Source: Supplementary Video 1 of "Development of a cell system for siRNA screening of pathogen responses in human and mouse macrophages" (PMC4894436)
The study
The authors build human and mouse macrophage reporter cell lines, test them with Toll-like receptor ligands and bacteria, and work out siRNA delivery conditions for genetic screens.

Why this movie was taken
It is part of the basic description of the mouse reporter line RAW G9, a clone of RAW264.7 macrophages. The cells carry GFP fused to the NF-κB subunit RelA (p65), driven by the mouse rela promoter; green shows where the fusion protein is and how much there is. The clone also carries a red mCherry reporter driven by the tnf promoter, but only the green channel is shown here. Single panel, live cells, field 107 x 107 µm. Bacterial lipopolysaccharide (LPS, 10 ng/ml) was added after the first image, so only the first frame is unstimulated. Images were taken every 8 min; 172 frames, about 23 h if each frame is one time point. No clock or scale bar is visible in the first and last frames.

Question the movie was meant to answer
Does the distribution of GFP-RelA within the cells change after LPS, and if so, when and how?

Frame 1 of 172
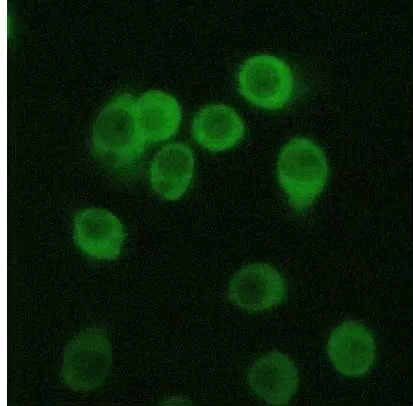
These macrophages are at rest, holding most of their NF-κB in the cytoplasm: in nearly every cell GFP-RelA forms a brighter rim around a dimmer, large round nucleus. From other work, RelA, usually paired with p50, is retained there by IκB proteins, chiefly IκBα, which mask its nuclear localisation signal and favour export. LPS, sensed by TLR4 with MD-2 and CD14, signals through MyD88 and TRIF to the IKK complex. IKK marks IκBα for proteasomal destruction, and freed RelA enters the nucleus to switch on genes such as tnf. It also induces IκBα and A20, which push RelA back out and damp the signal, so the experiment can ask whether entry is single, sustained or repeated. Because the rela promoter drives the fusion, total brightness can also change with synthesis, separately from location.

The nuclei are not empty; their residual signal may be a little shuttling RelA or cytoplasm above and below the nucleus. A few cells show weak nuclear contrast, so the baseline is not uniform. Brightness also differs between cells of this one clone, probably through unequal expression, though focal height could contribute. The cells are compact and mostly rounded, with little spreading, giving an unstimulated reference for shape as well.

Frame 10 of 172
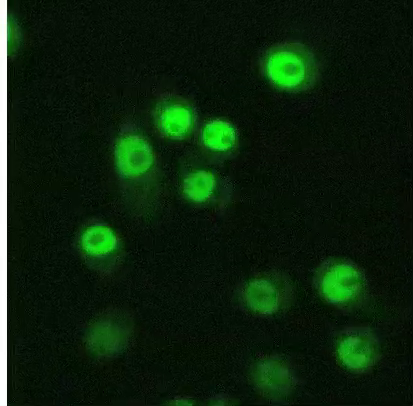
LPS has released NF-κB from cytoplasmic retention, and nearly all the macrophages have moved GFP-RelA into the nucleus. Little changes for about 24 min; by about 32 min the balance tips toward the nucleus, by about 40 min the pattern has inverted, and by about 48 min nuclear accumulation levels off. The lag probably covers LPS mixing, TLR4 signalling and IKK activation; other work puts the RAW264.7 peak near 30 min, and later at low LPS doses (PMC6418260). Once IκBα falls, import outpaces export, giving the steep switch. The cytoplasm empties as the nucleus brightens, so relocation explains most of the change, though new synthesis may add some.

The dark spots inside the filled nuclei are probably nucleoli, which RelA largely avoids while occupying the nucleoplasm, where its target genes lie. Cells respond almost together despite unequal expression; in the dimmest, poor focus may blur the nuclear contrast. At about 72 min RelA remains nuclear, so IκBα feedback has not yet visibly won. One macrophage has crawled roughly 30 µm, but its movement began before RelA entry.

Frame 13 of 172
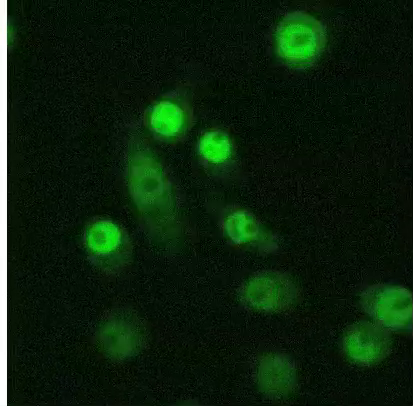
NF-κB is starting to leave the nucleus, and the exit is far less synchronous than the entry. In the elongating macrophage, the nuclear GFP-RelA signal fades steadily from about 80 min while the cytoplasm fills, and by about 96 min the two are almost even, with the nucleolus-like spot still dark. The large cell at the upper edge regains a clear cytoplasmic rim, and several lower cells shift more modestly, yet three compact cells keep RelA strongly nuclear.

This timing fits the feedback predicted earlier: newly made IκBα probably enters the nucleus, strips RelA from DNA and carries it out, while A20 may be dampening IKK. Cells may differ in how quickly they rebuild IκBα. Flattening could explain some of the elongated cell's overall dimming, but less easily its loss of nuclear contrast.

Another macrophage migrates about 15 µm, its nucleus briefly elongating on the way, and keeps RelA mainly nuclear, so moving does not require RelA exit.

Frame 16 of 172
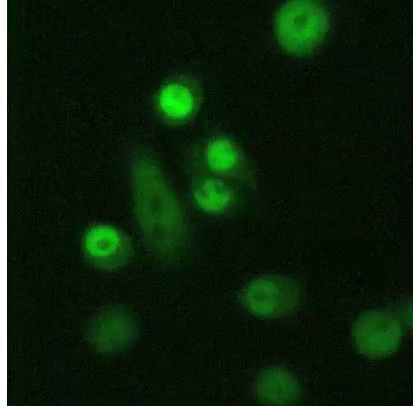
By about 2 h, RelA export has spread to more macrophages while others still hold it in the nucleus, so the population is splitting into early and late exiters. The lower cell near the field's edge loses most of its nuclear contrast within about 8 min. The large upper cell keeps a brighter nucleus until about 112 min, then becomes nearly even around its dark nucleolus-like spot. The elongated cell stays almost even without restoring the resting pattern, so import and export are probably near balance.

Two compact cells remain strongly nuclear; the third dims but still shows clear nuclear RelA as faint, thin cytoplasm spreads around it. Slower IκBα rebuilding or longer IKK activity could explain the late exiters. Dimming alone could reflect flattening, focus or bleaching, so loss of nuclear contrast is the stronger evidence for export.

The migrating macrophage draws in its trailing extension, travels about 10 µm and settles against that third cell, RelA still nuclear.

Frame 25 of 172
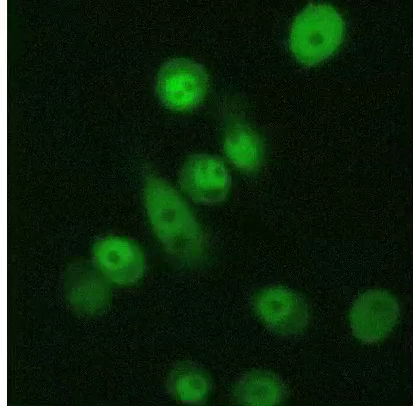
By about 3 h 10 min, the late exiters are exporting NF-κB too, but gradually: over more than an hour the two strongly nuclear compact macrophages lose nuclear GFP-RelA while their cytoplasm fills. In the touching pair, one cell gains a clear cytoplasmic rim and the other stays mainly nuclear. Rim gain alongside nuclear loss points to export rather than bleaching.

No cell clearly restores the resting dark nucleus. The large upper and elongated cells remain nearly even around their nucleolus-like spots, so persistent LPS signalling is probably sustaining IKK activity and balancing IκBα-driven export. The elongated cell brightens by about a third while covering much the same area, which could reflect new RelA synthesis or a thicker body; the large upper cell brightens much less.

The cell near the lower edge, almost even at 2 h, again shows a modestly brighter nucleus from about 2 h 40 min. This may be partial RelA re-entry, but sharper focus could contribute. A newly arriving neighbour also carries nuclear RelA, so the population remains out of step.

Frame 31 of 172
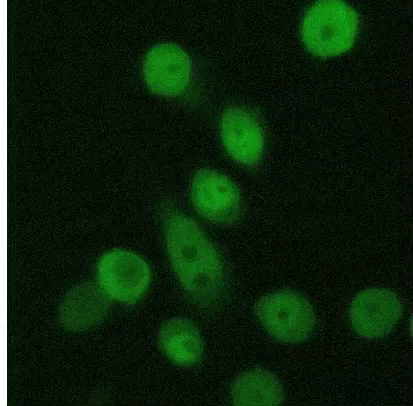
NF-κB export now goes to completion in one macrophage while most others settle near balance. The compact cell touching the dim neighbour starts with RelA mainly nuclear, becomes nearly even within about 16-24 min, and by about 4 h has a brighter cytoplasm around a dark nucleus. It is the first clear return to the resting pattern, showing that export can win even though LPS has not been removed. In this cell, IκBα has probably recovered enough to outpace import, perhaps with A20 restraining IKK. An inverted pattern cannot come from bleaching or uniform flattening.

The upper compact cell also loses its strong nuclear signal, but only to near-even, as does the lower right macrophage. The once-touching pair separates as one cell retracts its extension; both fade in nuclear contrast, though its partner stays modestly nuclear. The small macrophage crawling in from the lower edge still holds RelA in its nucleus, so timing and depth of export differ from cell to cell. No cell shows convincing re-entry.

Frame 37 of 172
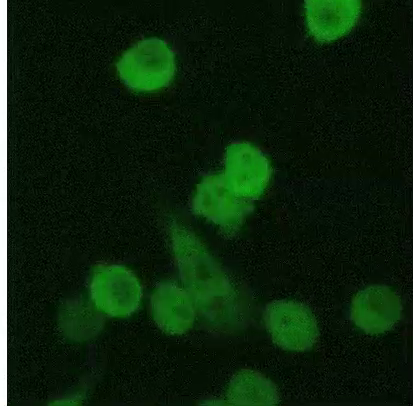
NF-κB export is outrunning import in a second macrophage, so a return toward the resting pattern is no longer confined to one cell. The upper compact cell is near-even at 4 h; by about 4 h 32 min it has a dark nucleus within bright cytoplasm, and it keeps this pattern to about 4 h 48 min. The first cell to revert still keeps RelA mainly cytoplasmic, which suggests a lasting shift, probably with IκBα replenished and IKK activity lowered. The large upper cell also dims modestly around its nucleolus-like spot, perhaps starting the same shift.

Late exiters are reaching balance. The small crawling macrophage moves up against the elongated cell and loses its nuclear RelA contrast by about 4 h 40 min. The separated pair touches again; the lower partner evens out while extending ruffled protrusions. Contact could influence signalling, but nothing here shows that it causes export. The elongated cell stays near-even, and no cell shows clear re-entry.

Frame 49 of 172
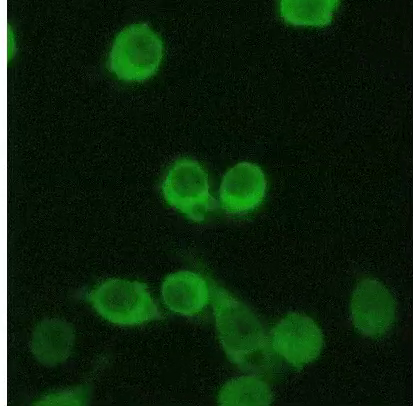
NF-κB export becomes the dominant state between about 4 h 48 min and 6 h 24 min, as most macrophages rebuild the resting pattern with LPS presumably still present. The upper cell of the touching pair goes from near-even to a dark nucleus by about 5 h 20 min. The small crawling cell follows by about 5 h 36 min, and the lower partner by about 5 h 52 min, as the pair separates. The elongated cell also gains a dimmer nucleus. Nucleolus-like spots lose their contrast because the nucleoplasm around them has emptied, which supports real export over dimming.

Onsets are staggered, yet each reversal takes roughly half an hour, probably as rebuilt IκBα overtakes falling IKK activity. Contact does not set the timing: the crawling cell reverts while touching a neighbour, the lower partner while leaving one.

The two lower-right cells and the lower-edge cell stay near-even, so feedback is not equally complete everywhere. The reverted macrophages keep crawling and reshaping, and no cell shows clear RelA re-entry.

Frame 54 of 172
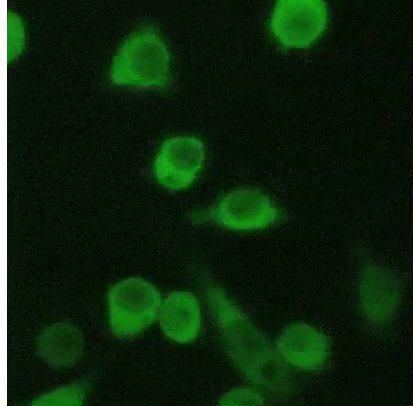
NF-κB remains mainly cytoplasmic in most macrophages through about 7 h 04 min, but one cell may be letting a little back into its nucleus. In the small macrophage beside the elongated cell, the nucleus goes from about two thirds of the cytoplasmic GFP-RelA level to nearly four fifths from about 6 h 48 min, and a nucleolus-like spot shows inside it, but the nucleus stays the dimmer compartment. A small, renewed dip in IκBα while LPS still signals could do this. The cell also narrows, so thickness or focus could contribute, and its reverted neighbour in contact with it stays cytoplasmic.

The rounded lower-right macrophage goes the other way, gaining a dimmer nucleus by the end, so late export continues.

In the central pair, both cells stay cytoplasmic as they touch, part and crawl; one stretches into two opposite extensions. Its partner carries a round GFP-free body that fades over about 30 min, probably a vacuole or macropinosome.

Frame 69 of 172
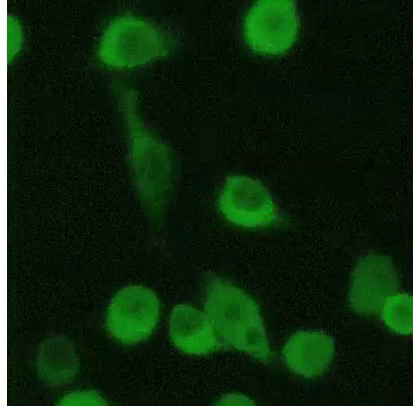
NF-κB stays mainly cytoplasmic in most macrophages from about 7 to 9 h, but a few cells shift their balance out of step. The small macrophage flagged as a re-entry candidate regains a clearly dim nucleus by about 8 h, so any re-entry was brief and partial. Two others shift the opposite way. The large upper cell starts first, its nucleus rising from under three fifths of the cytoplasmic level at about 7 h 30 min to about three quarters by 8 h 40 min. The small cell's rounder neighbour follows from about 8 h, its nucleus rising from half to about 0.7, with a nucleolus-like spot visible. In the upper cell the change survives comparison with its tnf-driven mCherry, which fills the cell and follows thickness, so some RelA has probably re-entered as IκBα control dips. Neither cell becomes nuclear-dominant, and no second synchronous wave appears.

One of the central pair stretches into a thin bipolar spindle after about 7 h 40 min. It dims as it spreads, probably because it flattens, yet its nucleus remains darker than its cytoplasm, so reshaping does not require RelA entry. The elongated cell does the reverse, shortening and brightening.

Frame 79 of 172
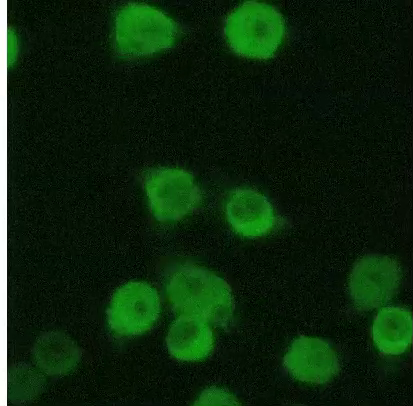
NF-κB stays mainly cytoplasmic or near balance to about 10 h 24 min, with individual macrophages still drifting and no second shared wave of entry. The compact cell near the upper edge is the clearest shift: its dark nucleus loses contrast from about 9 h 44 min and approaches even by the end. The cell reshapes too, but its companion tnf-driven mCherry, which tracks cell thickness, does not change in step, so this is probably limited RelA re-entry as IκBα dips. It never becomes nuclear-dominant.

The spindle-shaped macrophage retracts both extensions, gathers cytoplasm at one pole by about 9 h 44 min, then rounds up next to its former partner. Its brightening as it shortens supports the earlier flattening explanation, and its nucleus stays dimmer than the cytoplasm, though less so once rounded.

The formerly elongated cell stays near-even and keeps a round GFP-free body, probably a vacuole, throughout. Its smaller neighbour slides along it with a dark nucleus, so touching cells still set their NF-κB balance separately.

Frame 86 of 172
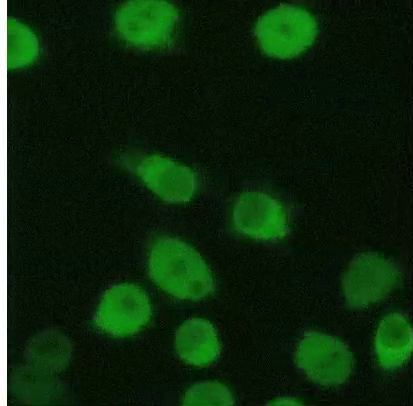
NF-κB control differs from cell to cell between about 10 h 24 min and 11 h 20 min, and no second wave of nuclear entry appears. The two large upper cells go on filling their nuclei, from about three quarters or four fifths of the cytoplasmic level to about nine tenths, and this persists when cell thickness is allowed for with the companion mCherry signal. The central pair and the right-edge cell instead retain dark nuclei within brighter cytoplasm. Probably IκBα, resynthesised under ongoing low-level signalling, is matching export to import at a different, slowly moving set point in each cell.

Shape changes faster. The former spindle cell spreads again by about 10 h 40 min, thinning and dimming as it extends processes, then draws them in and polarises by about 11 h 12 min, its cytoplasm gathered to one side of a still dim nucleus. The formerly elongated cell withdraws its thin margin, separates from its smaller neighbour by about 11 h 12 min and brightens throughout, more like thickening than RelA relocation. Its probable vacuole persists. The smaller neighbour's nuclear contrast weakens at the end, too briefly to call re-entry.

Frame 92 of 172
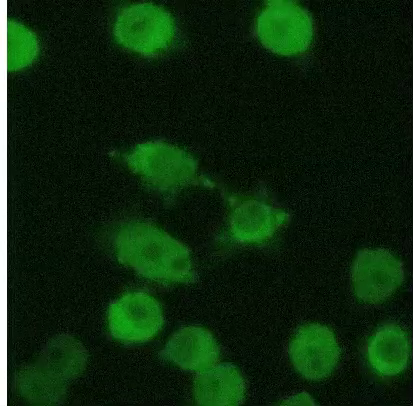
NF-κB remains mostly cytoplasmic or balanced to about 12 h 08 min, with no new shared wave of nuclear entry. The rounded macrophage just below the elongated cell regains a clearly dim nucleus within brighter cytoplasm from about 11 h 44 min, so its partial filling lasted between three and four hours and has now reversed. One of the two large upper cells, the compact one, starts to export again, its nucleus falling from about nine tenths to seven tenths of the cytoplasmic level, while the other stays near-even. The right-edge cell keeps its dark nucleus while lengthening and rounding up. IκBα feedback is therefore probably still holding a separate, shifting balance in each cell.

Motility continues without a matching RelA switch. The elongated macrophage advances about 8 µm, pushing out a thin margin and dimming, the reverse of its earlier thickening; its nucleus stays near-even and its probable vacuole persists. The central pair extend and withdraw processes repeatedly, yet both nuclei stay dimmer than the cytoplasm. The small macrophage crawls into contact with the lower-edge cell, its nucleus modestly dim, so contact brings no immediate RelA entry.

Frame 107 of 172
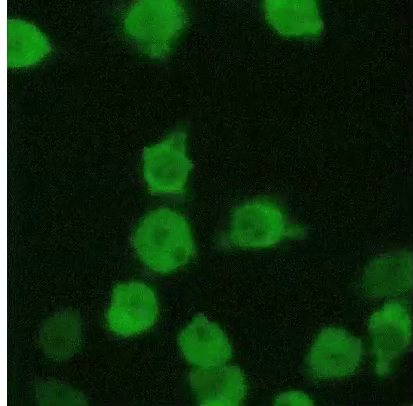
NF-κB drifts back toward the nucleus in several macrophages by about 14 h 08 min, at different rates and without nuclear dominance. The small macrophage touching the lower-edge cell shows this best: its nucleus rises from about 0.7 of the cytoplasmic GFP-RelA level at 12 h to nearly even by about 13 h 50 min. The compact upper cell, dim until about 13 h, also becomes almost even. Both rises persist when thickness is allowed for with the companion mCherry signal, so some RelA has probably re-entered as IκBα control loosens, with LPS or cytokines from neighbours still signalling. The rounded macrophage below the elongated cell also loses contrast toward the end.

The right-hand central cell loses contrast too, from about 12 h 30 min, and shows nucleolus-like spots. Its mCherry changes in step, however, so spreading or thinning explains most of that change rather than RelA entry.

The elongated macrophage briefly touches its rounded neighbour, then rounds up by about 13 h 28 min and brightens, probably by thickening, as RelA stays near-even and its vacuole persists. The right-edge cell stretches out a process while keeping a dim nucleus, again separating shape change from RelA entry.

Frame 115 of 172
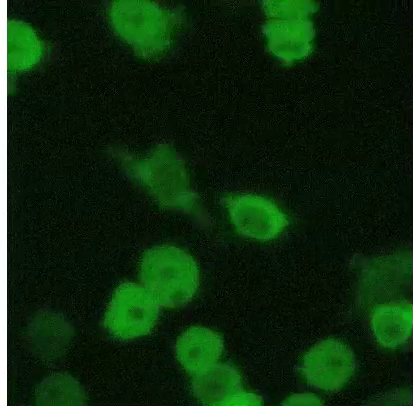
NF-κB remains close to balance in several macrophages to about 15 h 12 min. The small cell touching the lower-edge macrophage and the compact upper cell both hold nearly even nuclei, so their partial RelA re-entry lasts more than an hour rather than flickering; the small cell's nucleus only starts to dim again at the end. The right-hand central cell sharpens its bright rim around a dim nucleus by about 15 h 04 min as it rounds up, fitting a change of shape more than renewed export.

The larger upper-edge macrophage is probably dividing. A dark band crosses the cell from about 14 h 24 to 14 h 56 min, turning as it persists, as expected if a plate of condensed chromosomes excludes GFP-RelA; by 15 h 12 min a cleft separates two similarly bright lobes, the lower with a dark crescent. A second cell sliding in from outside the field is the main alternative, but the order fits mitosis better.

The other central cell spreads, shortens and spreads again, keeping a dim nucleus. The formerly elongated cell settles against its rounded neighbour by about 15 h 04 min; both stay near-even, so contact again triggers no visible switch.

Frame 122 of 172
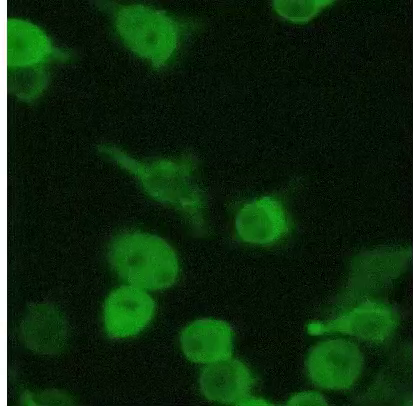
Cell division now looks like the best explanation for the upper-edge macrophage, and both probable daughters hold NF-κB in the cytoplasm. Its two lobes part at about 15 h 20 min and become two compact cells of similar size and brightness by 15 h 28 min, each already with a dark, rounded nucleus in brighter cytoplasm. The contrast sharpens by 15 h 44 to 15 h 52 min, before they move back toward or beyond the field's edge. The parent had been near-even for hours, so its re-formed nuclei exclude RelA better than the old one did; IκBα retention probably operates soon after nuclear envelopes close. The start of division lay partly outside the field.

Elsewhere there is no shared wave of entry. The small macrophage dims its nucleus from about nine tenths to about 0.7 of the cytoplasmic level, so export is regaining the lead there, while the compact upper cell stays almost even. The left central cell extends a long process that meets its partner at about 15 h 52 min and is clear of it by 16 h 08 min. The partner ruffles beforehand, then gathers cytoplasm to one side, its nucleus still dim. The right-edge macrophage also sends out a bulb-tipped process without nuclear RelA entry.

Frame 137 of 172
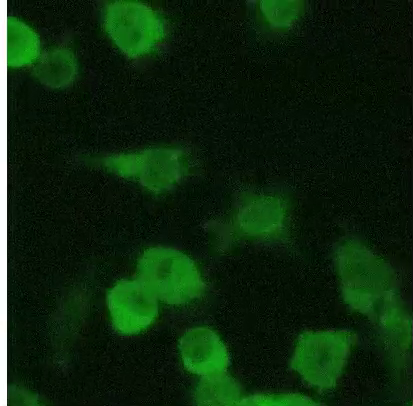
NF-κB export regains ground in two macrophages that had partly refilled their nuclei, between about 16 h 08 min and 18 h 08 min and again without a shared wave. The small macrophage touching the lower-edge cell continues a decline already under way: its nucleus falls from about 0.7 of the cytoplasmic level near 16 h 30 min to little over half by 17 h 30 min, and the fall persists when thickness is allowed for. The compact upper cell goes from even at about 16 h to about four fifths by 17 h. Replenished IκBα has probably regained the lead in both.

The right central macrophage spreads into thin processes and dims. Its nuclear contrast falls without RelA becoming dominant, so flattening is the simpler reading. Its partner slowly draws in one end and gathers cytoplasm behind a still dim nucleus.

The formerly elongated cell and its rounded neighbour part by about 17 h 04 min, then touch again by 17 h 28 min and press together, both near-even at first, so renewed contact triggers no immediate switch. The probable vacuole is no longer distinct by 17 h 52 min; it may have shrunk or left focus.

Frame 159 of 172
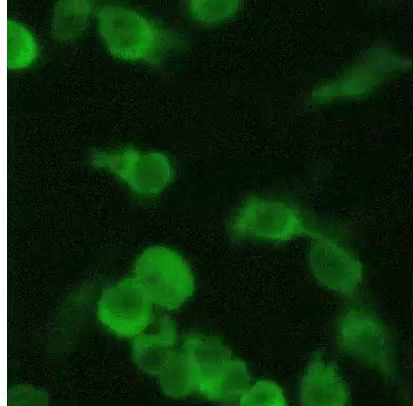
NF-κB export gains ground again between about 18 h 08 min and 21 h 04 min, with no second shared wave of entry. The rounded macrophage pressed against the formerly elongated cell has a clearly dim nucleus by about 18 h 16 min and keeps it, while its partner stays near-even until about 20 h 30 min. The compact upper cell falls from about three quarters to just over half of the cytoplasmic level by 20 h 08 min, cytoplasm gathering beside its nucleus. The elongated cell's vacuole is distinct again by 18 h 40 min, so it had probably left focus.

The lower-edge macrophage probably divides. It had lost its nuclear outline; by about 18 h 48 min it becomes two lobes, and by 19 h 04 min two smaller cells with equally dark nuclei flank the small macrophage, joined by bright cytoplasm. Cells entering from below are the main alternative. A fourth nucleus joins the crowd by about 20 h 32 min.

One of the pair at the upper edge, possibly a daughter of the earlier division, crawls away from about 18 h 56 min and elongates. The right central macrophage shortens and brightens by about 19 h 36 min and its dark nucleus reappears, supporting flattening as the reason its contrast had fallen.

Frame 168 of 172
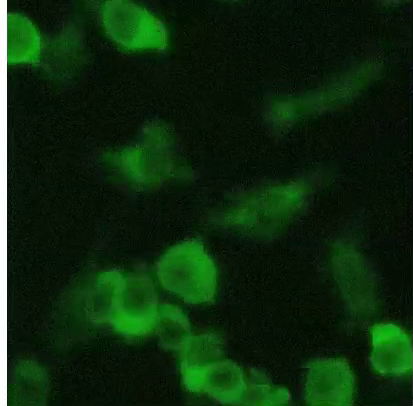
NF-κB export edges ahead in the formerly elongated macrophage, which had long stayed near balance, while no cell becomes nuclear-dominant by about 22 h 16 min. It parts from its rounded neighbour by about 21 h 36 min with a dim nucleus, at about six tenths of the cytoplasmic level, around its nucleolus-like spot and brighter cytoplasm to one side. IκBα-driven export has probably gained over import there, although cytoplasm shifting off the nucleus could sharpen the contrast. The compact upper cell simply keeps its already dim nucleus beside bright cytoplasm.

The lower crowd loosens into a chain of cells, several with their own rim and single dim nucleus, which favours separate macrophages over a multinucleate cell. Another cell appears against the rounded macrophage by about 22 h 08 min; its stronger mCherry matches crowd members rather than that macrophage, so it has probably crawled out of the crowd.

The right central macrophage spreads, dims, loses its link to its right neighbour by about 21 h 52 min and becomes spindle-shaped, again without clear RelA entry.

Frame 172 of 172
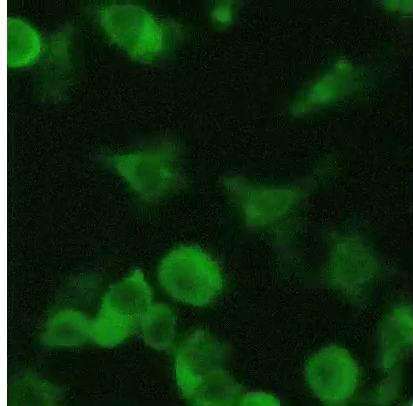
NF-κB ends the movie held mainly in the cytoplasm or near balance, with no cell clearly nuclear-dominant at about 22 h 48 min. The left central macrophage shows that this state survives reshaping: it rounds into a compact cell with a sharp cytoplasmic rim around a dim nucleus by 22 h 32 min, then spreads again, its nucleus still dimmer than the nearby cytoplasm. The rounded macrophage also keeps its dim nucleus. A neighbouring cell, probably the one that had crawled up against it, rounds up on its far side around its own dim nucleus, joined only by a thin neck, further supporting separate cells.

Over the whole movie, LPS drives one nearly synchronous RelA entry, inverted by about 40 min and levelling off by 48 min, followed by staggered exit over hours. Several cells then partly refill their nuclei between about 8 and 16 h, reaching at most near-even before most export again. That fits continuing tension between LPS signalling and IκBα and A20 feedback, although reduced receptor responsiveness or LPS loss could also contribute to the exit. Cytoplasmic RelA need not mean that signalling has stopped, since low-level shuttling could continue.

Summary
At rest, these macrophages hold most GFP-RelA in the cytoplasm. From other work, IκB proteins retain it there; TLR4 signalling through IKK destroys IκBα and frees RelA to enter the nucleus and switch on target genes (PMC8286839). After LPS, little changes for about 24 min. Nearly all cells then move RelA into the nucleus, inverting the pattern by about 40 min and levelling off by 48 min. Exit begins at about 80 min and is staggered. By 4 h most cells are near-even and one has regained a dark nucleus; by 6 h 24 min most have a cytoplasmic pattern. Rebuilt IκBα and A20 probably drive this, but neither is imaged. Between about 8 and 16 h several cells slowly refill their nuclei, to near-even at most, and most then export again; others keep dark nuclei throughout. Meanwhile the macrophages crawl, spread, retract and touch, and two probably divide, at about 14 h 25 min to 15 h 30 min and about 18 h 50 min. In the companion movie of the same field, tnf-driven mCherry rises from about 2 h 50 min, peaks near 9 h 30 min and then falls.

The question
Yes, the distribution changes, and the movie answers this clearly for the first response. GFP-RelA is cytoplasmic in frame 1, tips toward the nucleus by frame 5, is inverted by frame 6, levels off by frame 7 and is still nuclear at frame 10. Exit starts around frames 11 to 13, reaches near-balance in most cells by frame 31 and is cytoplasmic in most by frame 49. Later behaviour is answered partly. In three cells the nucleus rises from roughly half to about nine tenths or more of the cytoplasmic level (frames 57 to 125), and this persists when thickness is allowed for with mCherry, so limited re-entry is likely; in the right central cell it does not, and shape explains the change. With no unstimulated control movie, the link to LPS rests on timing, and the cause of exit is not shown.

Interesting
Entry is nearly synchronous, but exit times differ by hours, and some cells stay near-even while others revert. Cells may rebuild IκBα at different speeds or sustain different IKK activity. I am confident of the spread, not its cause. Tracking RelA with an IκBα reporter, and knocking down IκBα or A20, would test it.

Partial re-entry peaks in two cells, the small macrophage and the compact upper cell, at about 14 h, well after tnf-driven mCherry has peaked. This could be renewed signalling, perhaps from secreted cytokines, or loosened feedback. Confidence is moderate, from few cells. Blocking TNF or washing out LPS would test it.

Both probable divisions yield daughters with RelA-poor nuclei (frames 109 to 120 and 140 to 146), although the first parent had been near-even for hours. Retention may resume soon after mitosis. Confidence is good for the first division, moderate for the second and low for the rule. A DNA marker and fresh LPS at timed points after division would test it.

Late cells often become spindle-shaped or multi-pronged (frame 172), while few were spread at the start, yet RelA stays mostly cytoplasmic. This could be a lasting activation phenotype, uncoupled from current RelA location. Confidence is moderate, since culture time could also cause it. Untreated movies, LPS washout and volume imaging would separate these.

